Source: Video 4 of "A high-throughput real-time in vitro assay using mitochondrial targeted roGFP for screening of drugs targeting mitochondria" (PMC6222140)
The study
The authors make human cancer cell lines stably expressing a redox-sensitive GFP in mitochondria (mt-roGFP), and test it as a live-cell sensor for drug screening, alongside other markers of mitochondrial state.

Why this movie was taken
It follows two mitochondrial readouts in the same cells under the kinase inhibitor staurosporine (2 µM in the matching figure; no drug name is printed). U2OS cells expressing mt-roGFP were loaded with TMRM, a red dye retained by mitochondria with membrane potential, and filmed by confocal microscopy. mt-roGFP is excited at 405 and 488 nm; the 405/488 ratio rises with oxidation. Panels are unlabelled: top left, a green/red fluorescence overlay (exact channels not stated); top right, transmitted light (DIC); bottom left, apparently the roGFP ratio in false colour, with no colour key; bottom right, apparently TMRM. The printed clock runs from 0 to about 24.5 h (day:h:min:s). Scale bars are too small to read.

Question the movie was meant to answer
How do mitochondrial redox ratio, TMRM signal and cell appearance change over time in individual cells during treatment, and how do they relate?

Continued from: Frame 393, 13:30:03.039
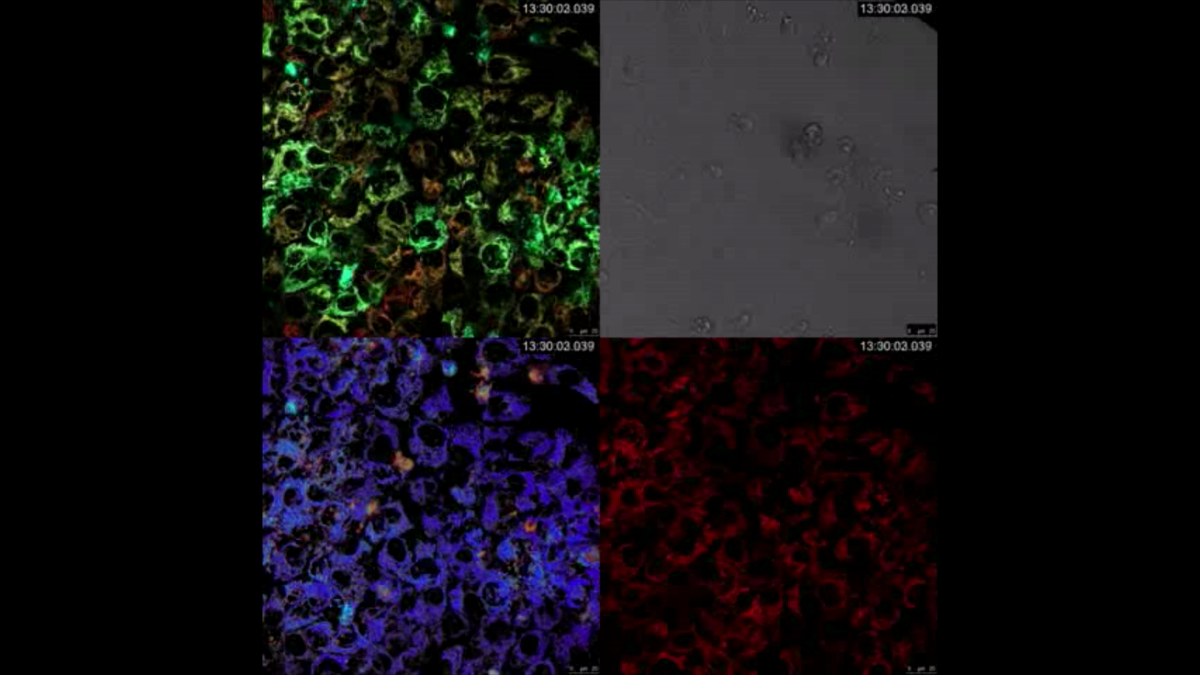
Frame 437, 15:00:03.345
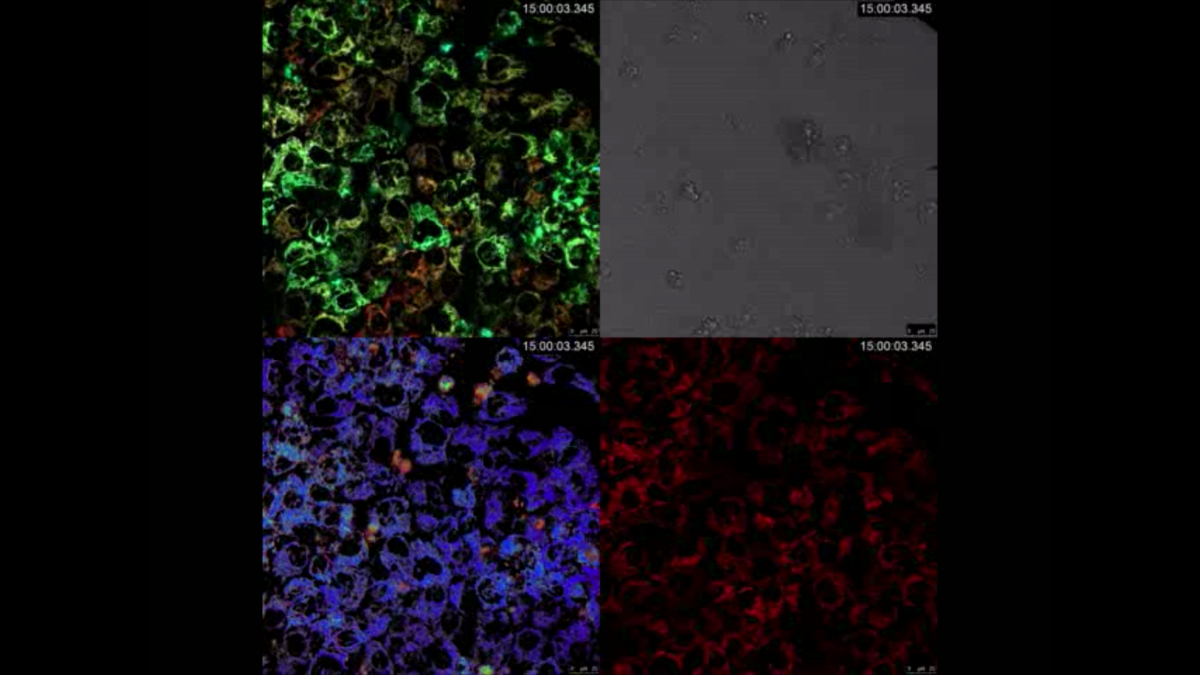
Single cells keep failing at about the same pace, and two more show potential loss first. Left of centre, a network still rich in TMRM at 13.5 h loses more than half of it by 14 h, while its roGFP brightens by about two thirds and its ratio stays near baseline. By 14.5 h it has pulled in, leaving a gap beside shifted clumps, and transmitted light already shows a granular body there. At the top of the open corner, a TMRM-weighted network at 14.5 h has drawn into a small, sensor-bright ring by 15 h. Its TMRM is gone, and its ratio is only slightly shifted.

The lower-left clump leaves the fluorescence plane by 14 h just as a granular body appears beside it, supplying the match missing earlier; the cell probably rounded up off the sheet. The neighbouring corner clump, formed by 13 h, stays moderately shifted until 14.5 h and shifts further by 15 h, supporting slow oxidation after collapse, probably as NADPH runs down.

Most other cells retain perinuclear TMRM. Their ratios stay near baseline on the side of the open corner, but some energised, sensor-bright networks on the opposite side now sit mildly shifted, which may be slow sublethal oxidation.

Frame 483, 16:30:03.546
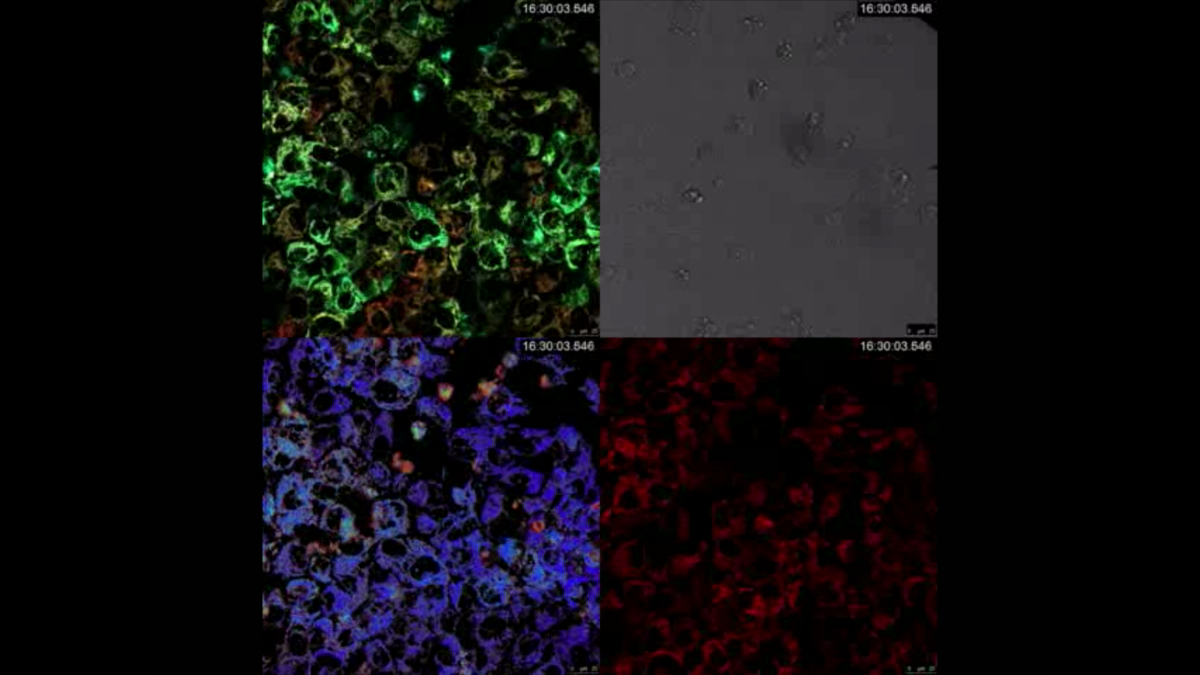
Cell-by-cell collapse continues, with at least two cells contracting in the first half hour. The large ring-shaped network above the centre still has a near-baseline ratio, a faint TMRM ring and a mixed overlay at 15 h. By 15.5 h its TMRM is gone and it is a small clump with a moderately shifted ratio, so one sampling step hides the order of depolarisation and oxidation. Transmitted light shows a smooth rounded body there first, granular by 16 h, as expected if rounding precedes caspase-driven blebbing.

The cell at the top of the open corner, which had lost its TMRM by 15 h, also shrinks by 15.5 h, over a granular body in transmitted light. Its ratio then shifts modestly, again later than its potential loss.

Left of centre, a clump shifts further by 16 h and is missing from the fluorescence plane at 16.5 h, yet a rounded body stays at that place in transmitted light. It probably rose out of focus rather than detached, so counting shifted clumps underestimates deaths. Most survivors keep TMRM, and their ratios are near baseline or only mildly shifted.

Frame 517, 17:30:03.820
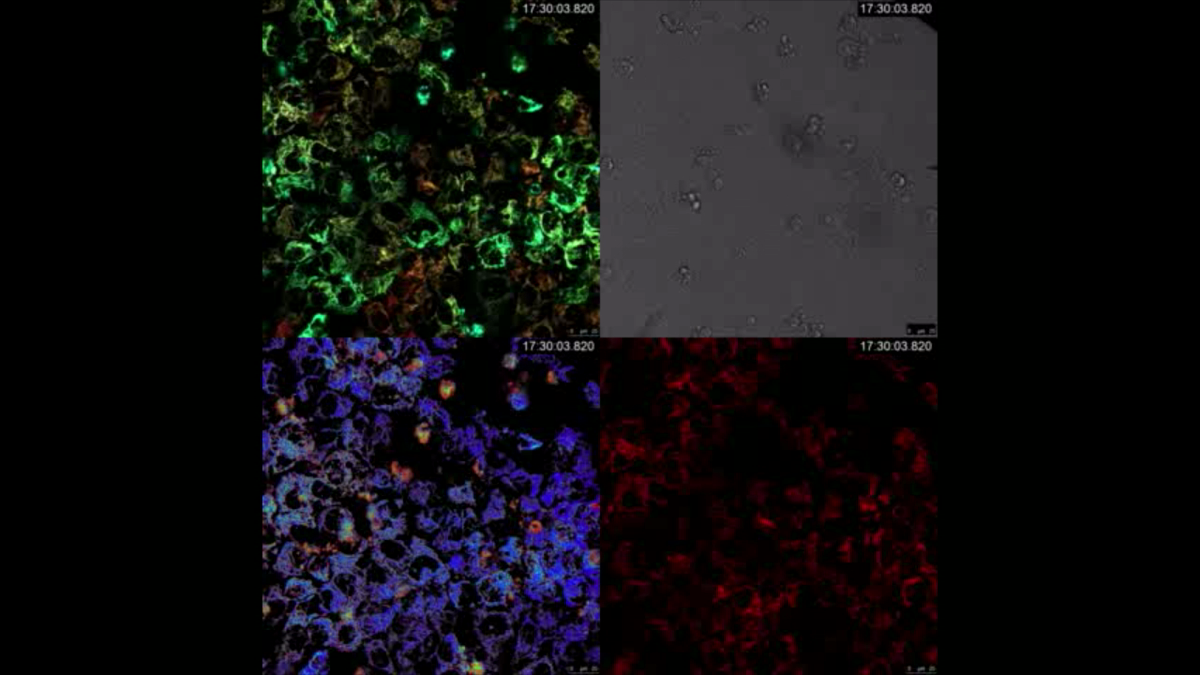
Collapse is now spreading through the cells around the open corner, and these deaths help separate contraction from oxidation. The last spread cell in that corner still has a TMRM ring and mixed overlay at 16.5 h. By 17 h its overlay turns roGFP-weighted while its ratio stays mostly near baseline. By 17.5 h it is a small clump, still only slightly shifted, where transmitted light shows a granular body. Potential loss and contraction therefore both precede strong oxidation here, probably because matrix reductants outlast respiratory failure.

Just below, part of the sheet's border shrinks into a bright shard between 17 and 17.5 h, also with little ratio change, and a lower-left ring contracts similarly. A lower-edge clump is already clearly shifted when it appears at 17 h, so the lag varies or is too short to sample.

The cell above the centre that collapsed by 15.5 h shifts further by 17 h, supporting delayed oxidation. TMRM looks patchier across survivors, but softer focus could contribute.

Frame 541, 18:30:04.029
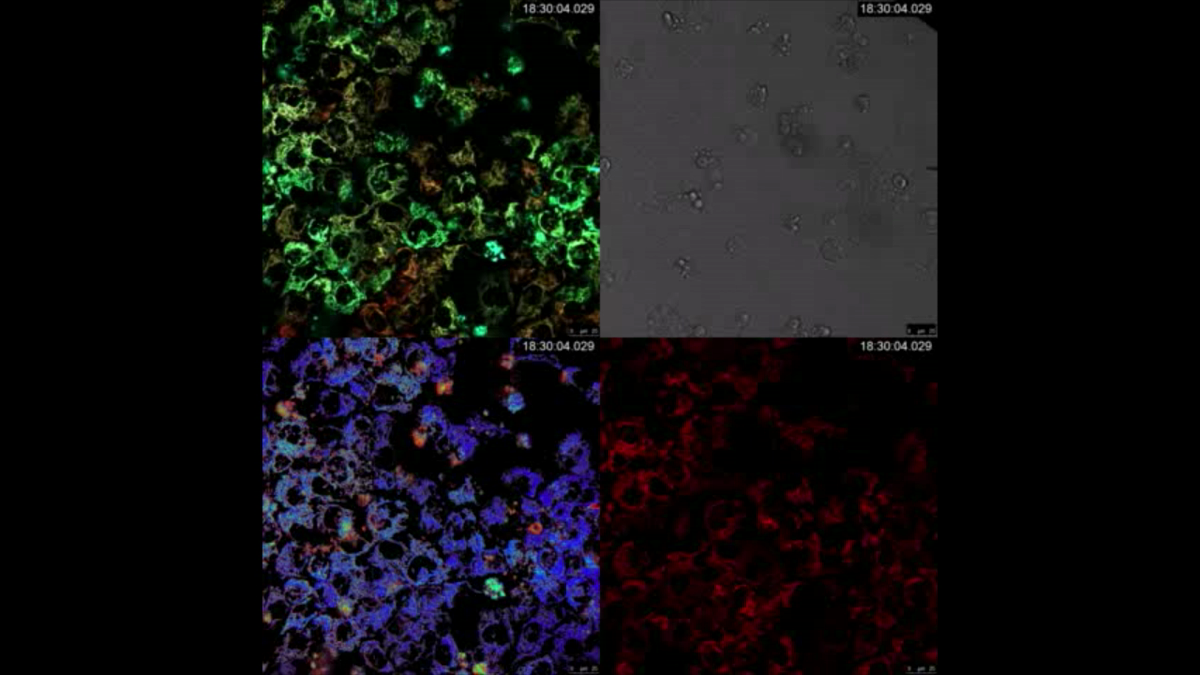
Single cells keep collapsing, and the lag before strong oxidation varies between them. Right of centre in the lower sheet, a ring-shaped network that was well loaded with TMRM at 17 h has lost about a third of it by 17.5 h and becomes a compact, moderately shifted clump by 18 h. Transmitted light shows a granular body there at 18.5 h. Since the dye was present before, weak loading does not explain the fall, and potential was probably failing before contraction. Its ratio already sat slightly toward the shifted side, so oxidation may have begun early too.

The open-corner cell that contracted by 17.5 h is still only slightly shifted an hour later, and the border shard shrinks and dims with similarly little change as a granular body appears. Their matrix reductants probably outlast collapse. The older clump above the centre shifts further, supporting slow oxidation.

The contracted lower-left cell leaves the fluorescence plane by 18 h beside a large granular body, probably rounding upward and carrying its mitochondria with it. Clearer TMRM rings at 18.5 h suggest that the earlier patchiness was partly focus, so many survivors remain energised.

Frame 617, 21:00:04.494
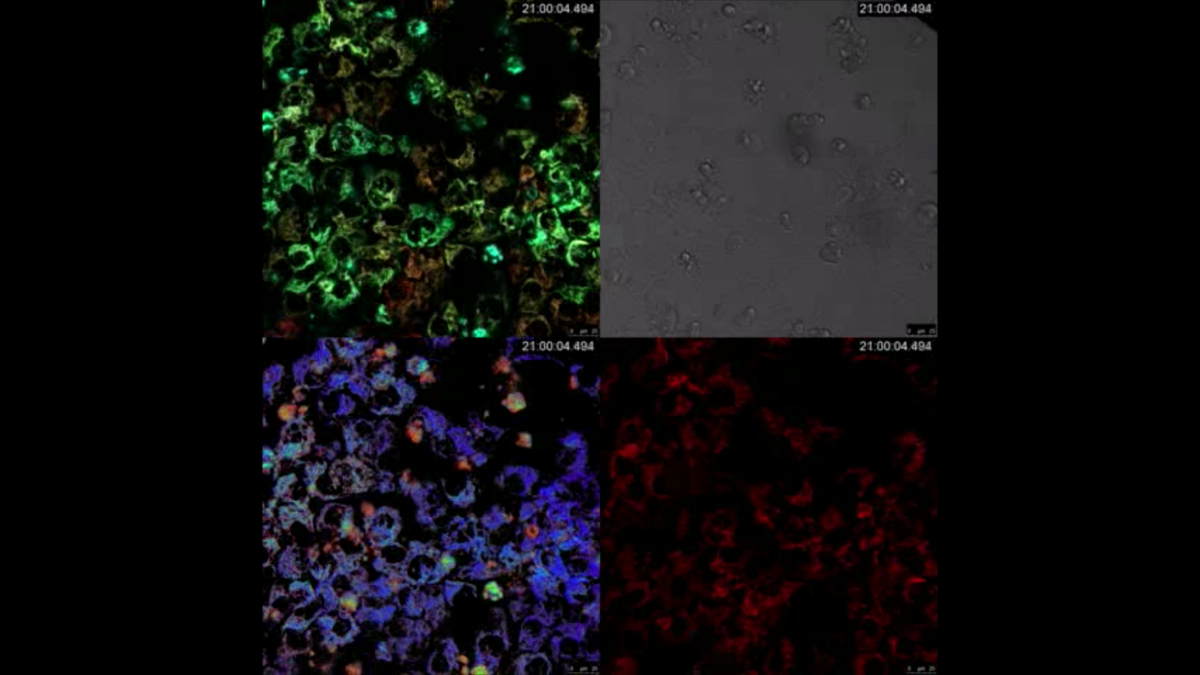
The two contracted cells in and beside the open corner now oxidise clearly, hours after collapsing, which supports reductants outlasting contraction. The cell that contracted by 17.5 h drifts gradually through 20.5 h and then turns strongly shifted by 21 h, four hours after its TMRM loss; the border shard takes the same path faster and is mostly strongly shifted by 20 h. NADPH regeneration and thiol repair probably run down slowly. The clump right of centre in the lower sheet stays only moderately shifted, so this decline differs between cells.

Near the top, a cell beside older shifted debris still has TMRM at 20.5 h but by 21 h has lost it and collapsed into a bright, moderately shifted clump. A left-edge cell brightens from 20 h and becomes similarly shifted.

A large network left of centre resolves the order better. Its ratio has looked speckled since about 18.5-19 h, yet it keeps its TMRM to 20.5 h. By 21 h it has lost about half of that dye and its roGFP is much brighter, while it remains spread and without a further ratio shift. Mild oxidation may therefore come before depolarisation here, although weak sensor signal could add noise. Networks nearer the top also lose TMRM brightness; softer focus contributes.

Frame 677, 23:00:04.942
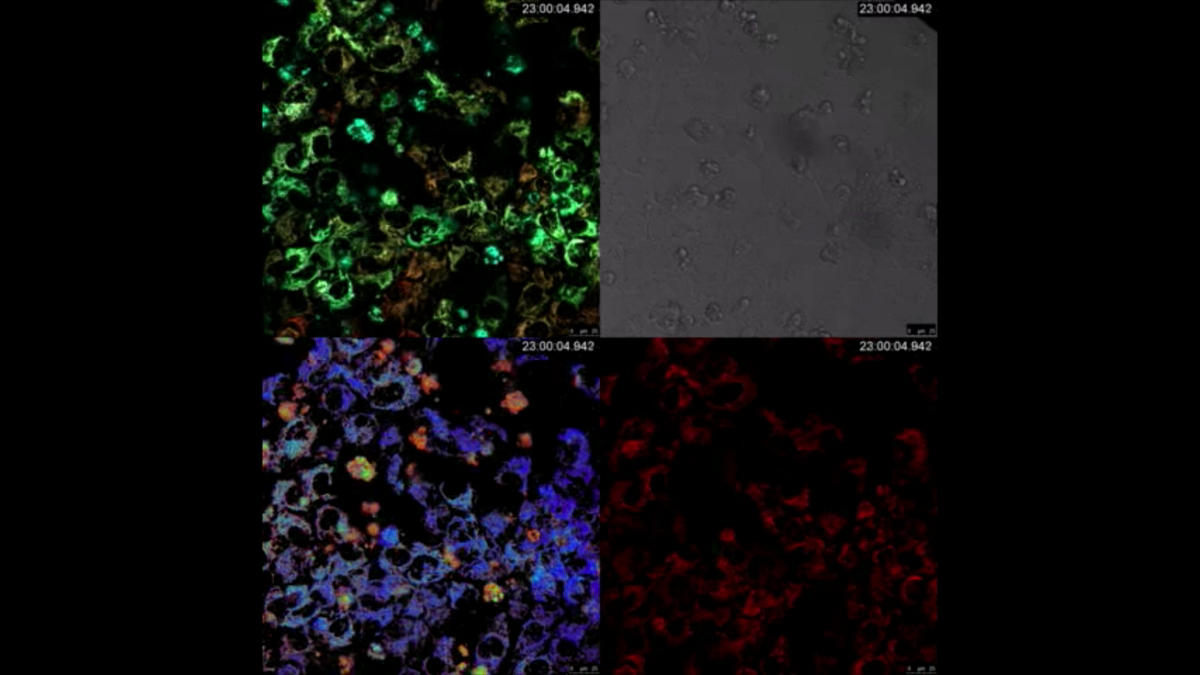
The speckled network left of centre, which lost TMRM by 21 h, now dies. By 21.5 h it collapses into a moderately shifted clump, which then oxidises steadily to 23 h as a granular body settles in transmitted light. This again fits potential loss before contraction and slow exhaustion of matrix reductant; whether the early speckling was real oxidation stays open.

The ring-shaped cell below and to its right takes another course. By 22 h it contracts, its roGFP brightens, its ratio shifts slightly and its TMRM falls by about a third, without disappearing. By 22.5 h its ratio is nearer baseline and the TMRM is gathered in a bright spot, with a modest rise in the total. It may have partly repolarised, perhaps by reverse ATP synthase activity, although contraction concentrating residual dye or bringing it into focus explains much of this.

Above the central gap, a TMRM-weighted network at 22.5 h has lost its TMRM by 23 h and become much brighter in roGFP, while its ratio stays near baseline. It repeats the depolarisation-first pattern.

The slow clump right of centre finally shifts further. Networks near the top still show TMRM rings, weakening the earlier suggestion of depolarisation there.

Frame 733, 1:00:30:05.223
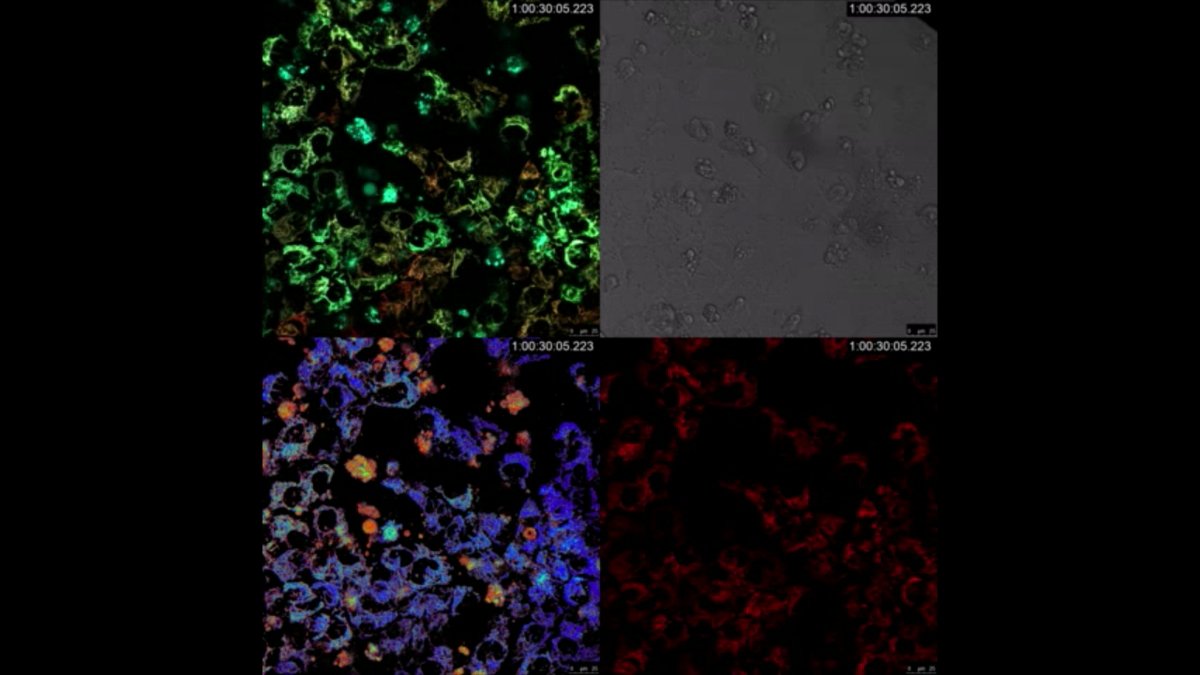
The contracted cell left of centre now fails completely. Its TMRM spot fades through 23.5 h with the ratio still close to baseline, and by 24 h the TMRM is gone and the ratio has shifted moderately. Any recovery was brief. In this cell contraction came first, and final potential loss and oxidation fall within one half-hour step.

Above the central gap, the network that lost TMRM by 23 h with a near-baseline ratio is gone from the plane by 23.5 h, so potential loss preceded its disappearance. The network just below it had stayed sensor-bright with little TMRM and a near-baseline ratio for hours. It shrinks by 23.5 h as a granular body appears there, still with only a small shift, so low potential can persist for hours before collapse. A lower-right clump shifts moderately by 24 h. The clump that collapsed by 21.5 h oxidises further, again fitting slow exhaustion of matrix reductant.

Many surviving cells still hold TMRM, though dimmer, after a day. Near the right margin their ratios stay near baseline, while energised networks on the opposite side are mildly shifted. The movie shows asynchronous single-cell death: TMRM loss often precedes contraction, and strong oxidation usually follows it by hours, but the order is not fixed.

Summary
In U2OS mitochondria, respiration builds the potential that retains TMRM, while NADPH-fed thiol systems keep mt-roGFP reduced. Staurosporine inhibits many kinases and, in other work, triggers Bax/Bak-dependent outer-membrane permeabilisation and caspase activation; neither is imaged here. For about the first 6 h most cells held TMRM and a near-baseline ratio, although a left-edge cell already lost TMRM by 1.5 h, collapsed by 2-2.5 h and was largely strongly shifted by 3.5 h. From 6.5-7 h failures became regular. The open-corner cell lost its TMRM by 7 h, collapsed by 7.5 h with a moderate ratio shift, and shifted strongly by 10 h. Others collapsed one by one through 24 h, usually contracting within one half-hour step and becoming granular in transmitted light. Their ratio often kept shifting for hours, probably as reductant supply and thiol repair ran down. By 24.5 h the sensor-bearing area had shrunk by about a quarter and strongly shifted clumps were common, yet many cells still held TMRM, about a third dimmer, in spread networks, some of them mildly shifted. Cells probably differ in their apoptotic threshold.

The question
The movie answers largely in individual cells. In at least seven spread cells TMRM falls within one half-hour step while roGFP brightens and the ratio stays at or close to its earlier value: the left-edge cell (1.5 h), four around the open corner (7, 10.5, 12.5 and 17 h), one left of centre (14 h) and one above the central gap (23 h). Contraction usually follows in the next step, and in the corner cells strong oxidation follows TMRM loss by about 2.5-4 h. The order is not fixed: one cell left of centre contracted by 22 h and lost its last TMRM, with a ratio shift, only by 24 h, and some cells do everything within one step. Detachment, rising out of focus and half-hour sampling hide other sequences. There is no colour key, but in the same study's ionophore movie cells that lose TMRM within minutes move in the same direction within about half an hour, which supports reading the shift as oxidation. Without an untreated control, the cause of death remains an inference.

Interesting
First, oxidation lags potential loss by hours here, but by only about half an hour under the ionophore, where cells stay spread. Potential loss alone may therefore not explain the slow phase; persisting reductant, or a different kind of damage, could. I am moderately confident of the lag and unsure of the cause. Imaging every 2 min, with NADPH and glutathione sensors and a caspase inhibitor, would separate these.

Second, roGFP becomes brighter as TMRM leaves, in several cells while the network is still spread. TMRM may quench or absorb sensor light, or the network may gather into the plane. The ratio should cancel much of this only if both excitations change equally. The same cells without TMRM, and z-stacks, would test it.

Third, surviving, TMRM-holding networks on the side away from the open corner drift toward the shifted side. In their sensor-bright parts the mildly shifted share rises from about 2% at 5 h to about half from 19 h onward, while it stays below about a fifth near the right margin. Weak sensor signal does not explain this, so sublethal oxidation may precede depolarisation in some cells, but uneven illumination or light exposure could contribute. DTT and diamide calibration, a redox-insensitive sensor and an untreated field would test it.

